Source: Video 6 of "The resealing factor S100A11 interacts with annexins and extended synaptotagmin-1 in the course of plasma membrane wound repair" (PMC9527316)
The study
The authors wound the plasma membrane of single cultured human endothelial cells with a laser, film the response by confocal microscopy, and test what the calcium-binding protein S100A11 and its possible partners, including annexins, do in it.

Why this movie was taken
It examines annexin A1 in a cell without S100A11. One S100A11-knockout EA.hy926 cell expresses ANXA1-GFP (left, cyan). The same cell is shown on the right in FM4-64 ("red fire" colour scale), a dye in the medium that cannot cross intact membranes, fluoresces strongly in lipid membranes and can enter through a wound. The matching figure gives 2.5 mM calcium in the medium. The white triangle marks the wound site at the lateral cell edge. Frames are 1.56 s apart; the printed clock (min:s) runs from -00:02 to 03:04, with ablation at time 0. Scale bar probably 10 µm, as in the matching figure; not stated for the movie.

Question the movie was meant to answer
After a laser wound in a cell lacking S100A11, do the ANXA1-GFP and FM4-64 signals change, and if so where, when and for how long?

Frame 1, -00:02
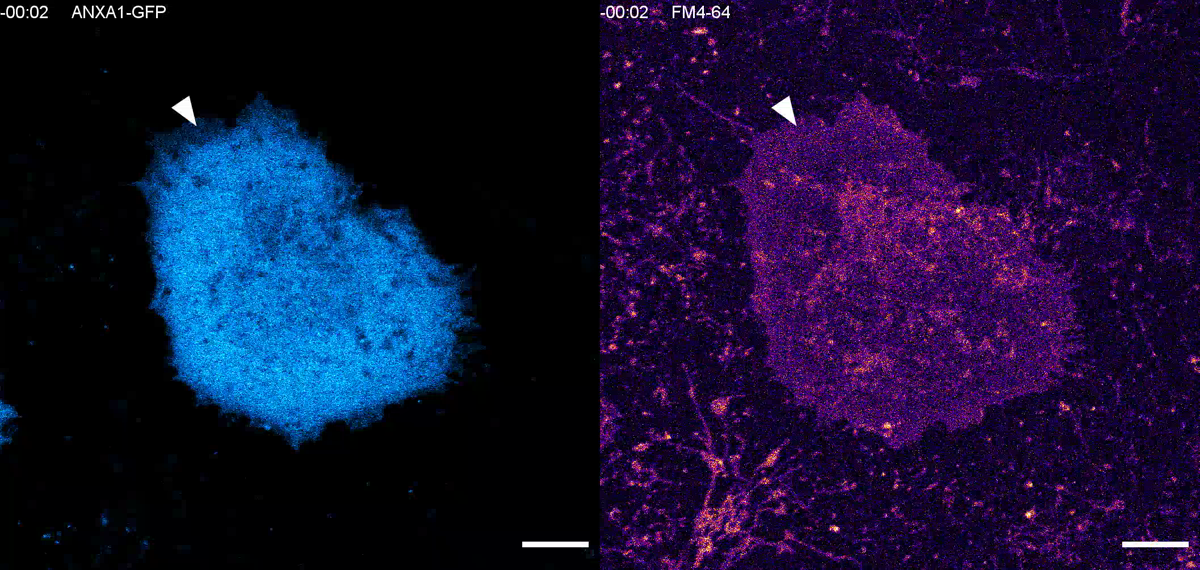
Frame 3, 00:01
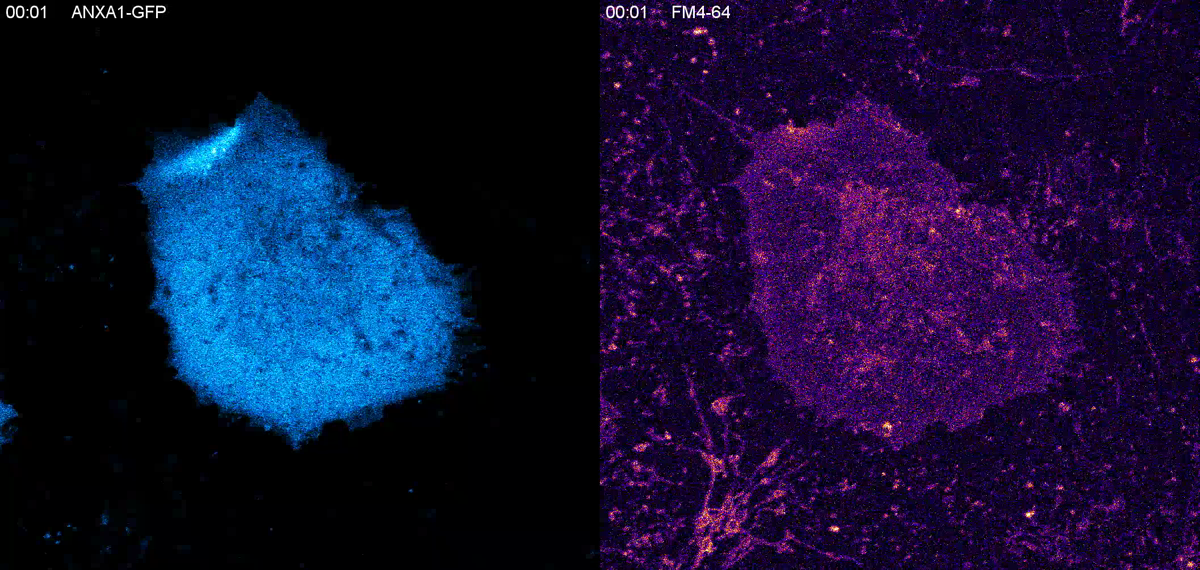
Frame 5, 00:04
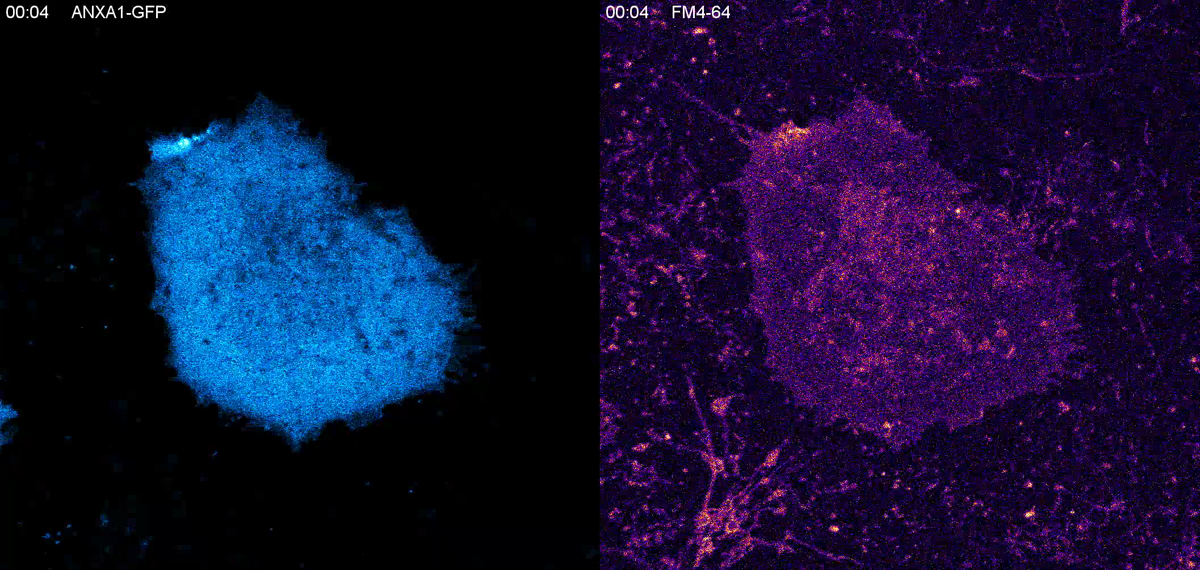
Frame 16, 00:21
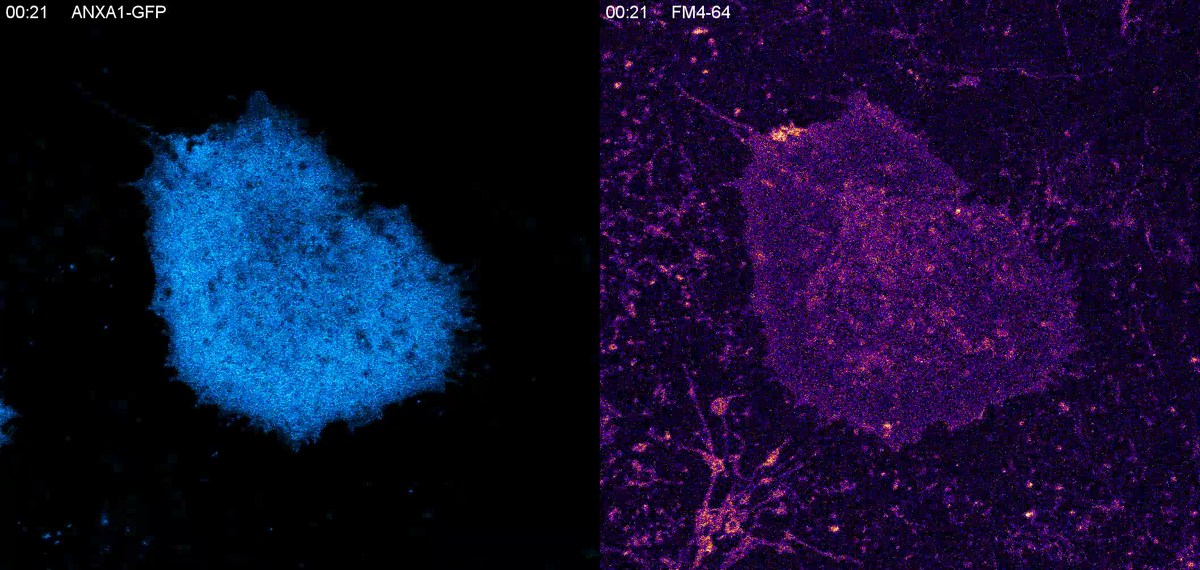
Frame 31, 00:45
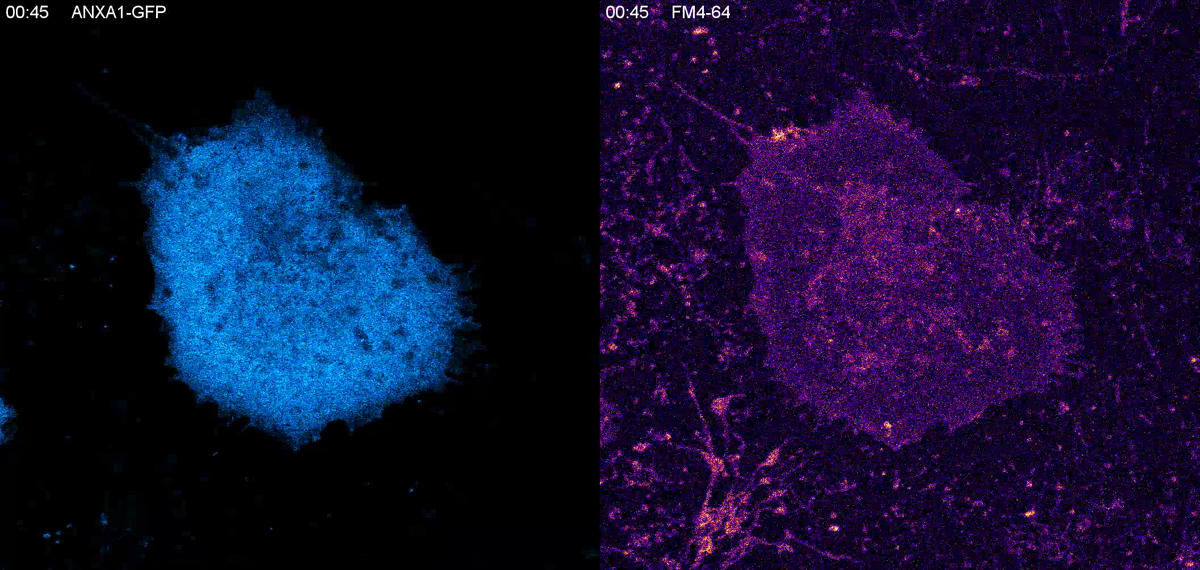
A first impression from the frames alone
Annexin A1 binding starts inward of the rim, then retreats outward and sideways into the corner. Seen: by frame 3 ANXA1-GFP forms a crisp band parallel to the edge, with a dim zone on its rim side. By frame 5 it is a patch at the corner beside the target, and by frame 7 a single focus. A simple picture has annexin densest at the hole from the start and shrinking toward it. Here the early maximum is inward and the late maximum is beside the target. Inference: incoming annexin is captured where it first meets high calcium, and the capture line retreats as calcium falls, lingering in a narrow corner that clears calcium slowly. Alternatives are sliding of annexin-coated surface membrane, laser bleaching of the rim, or lack of cytoplasm at the rim.

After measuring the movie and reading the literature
Annexin band forms inland, then retreats to wound
In one punctured endothelial cell, annexin A1 first collects in a strip a few micrometres inside the edge, and over about six seconds the strip moves out and sideways and shrinks to a small spot at the wound, while visible membrane landmarks stay still.

Untested first: no calcium was imaged, there is one ANXA1 cell, and the landmark test was run only in it.

Annexin A1 binds membrane when calcium is high, so one might expect it to be densest at a hole from the start. In this cell it is not. At the first frame after ablation ANXA1-GFP forms a strip inside the cell: signal is up by half at 4-6 µm from the FM4-64 wound patch and down within 3 µm. The strip moves out, its peak ratio reaching 2-3 µm by frame 5, and its area falls from 48 to 9 µm2 by frame 7, after a slight rise at frame 4. It also slides left, which briefly takes its centroid away from the wound. The first reader's observation holds, with one correction: the patch in frames 5-6 is mostly beside the FM4-64 patch, but the last focus in frames 7-8 lies on it, on its corner side.

Is membrane carrying the protein? FM4-64 structure around the strip shifts less than a pixel while the strip moves about ten per frame. Is the dark rim bleached? Partly: the wound rim loses over half its signal at once, and a calcium-binding mutant of S100A11 also loses rim signal. But bleaching cannot make a moving bright band. At frame 3 a shallow trough behind the strip roughly matches its excess, as capture of soluble protein predicts; by frames 4 and 5 the two no longer balance.

An inland band that ends nearer the wound recurs in three of five other movies, all S100A11 constructs, and in no other annexin movie. The repeats are imperfect: Video 8 jumps, Video 5's edge reshapes, and none of the three has the trough. The band is missing in Video 9; Video 7 (ANXA2) brightens inland without clear retreat. Both those cells fail to repair.

I favour a calcium-gated capture zone that contracts as the hole seals, at about 65%. Seen: the moving band, fixed landmarks, fast loss. Inferred: the calcium contour. Slow clearance in a corner is untested. Video 11 sets a limit: calcium-dependent E-Syt1 puncta stay raised while S100A11 retreats, so the line is not the edge of all raised calcium.

The source paper names waves, shows this cell's inland band in Fig. 4A, and suggests dissociation and reassociation for S100A11, but plots a 10 µm average. Muscle papers report annexin A4 and A6 waves travelling to the wound. Earlier endothelial papers could not be read. This is a measured new case of known behaviour.

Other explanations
1. Annexin-coated membrane sliding outward. Against: FM4-64 landmarks fixed while the band moves (1 cell). Inner-leaflet flow and single-molecule motion unresolved. About 5%.
2. Bleaching or damage of the rim. Partly true: wound rim 96 to 40 at frame 3, other rim 164 to 156, and V9 also loses rim signal (0.14-0.45 within 4 µm). Explains the innermost 0-2 µm gap, not the +50% band at 4-6 µm or its movement. About 5% alone; likely contributor.
3. Little cytoplasm or binding membrane at the rim. Against as sole cause: ratios to pre-wound still peak inland, and later reach 2.41 at 2-3 µm. About 5% alone.
4. Directed lateral movement with repeated dissociation and rebinding, the authors' suggestion for S100A11. Not separable at 1.56 s per frame. About 15%.
5. Raster, drift or compression artefact. Against: no drift, far above noise. Under 2%. Remainder unassigned.

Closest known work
Nearest opened: PMC9527316 (source): same cell and band, waves named, dissociation-reassociation suggested for S100A11. Left as new: position over time, fixed landmarks, sideways finish.
PMC8877144 (opened): human myotubes; ANXA4 recruitment starts about 20 µm away and travels as a wave to the wound, as does ANXA6; calcium-gradient trapping and release on recovery proposed. Differs: states the wave was never observed for ANXA1 in muscle; driving force unidentified.
PMC7409186 (opened): AnxA6 wave-like recruitment about 20 s after injury; cites an S100A11 wave in HeLa; mechanism left open.
PMC10882027 (opened, passages): annexin review; passages returned do not describe this retreat.
Abstracts only: PMC5696365, PMC5964096, PMC7226253, PMC13374510 (annexin accumulation at wounds).
Not found in the searches and not read: Koerdt and Gerke 2017, Ashraf and Gerke 2021, which the source cites for endothelial annexin waves; they may already contain this.

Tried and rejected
Rejected: drift or panel misregistration; saturation (13); repeated frames (3); bulk surface flow in this cell (18); bleaching alone (13, and V9 in 18). First local-shift attempt failed on a software option (13) and was redone (18). V11 radial distances use a wound point outside the cell mask, so only direction and timing are used. FM4-64 edge tracing failed in some columns (background specks). Dropped after re-checking: a general mass-balance claim (frame 3 only) and trough as a shared feature (0 of 3 S100A11 movies).

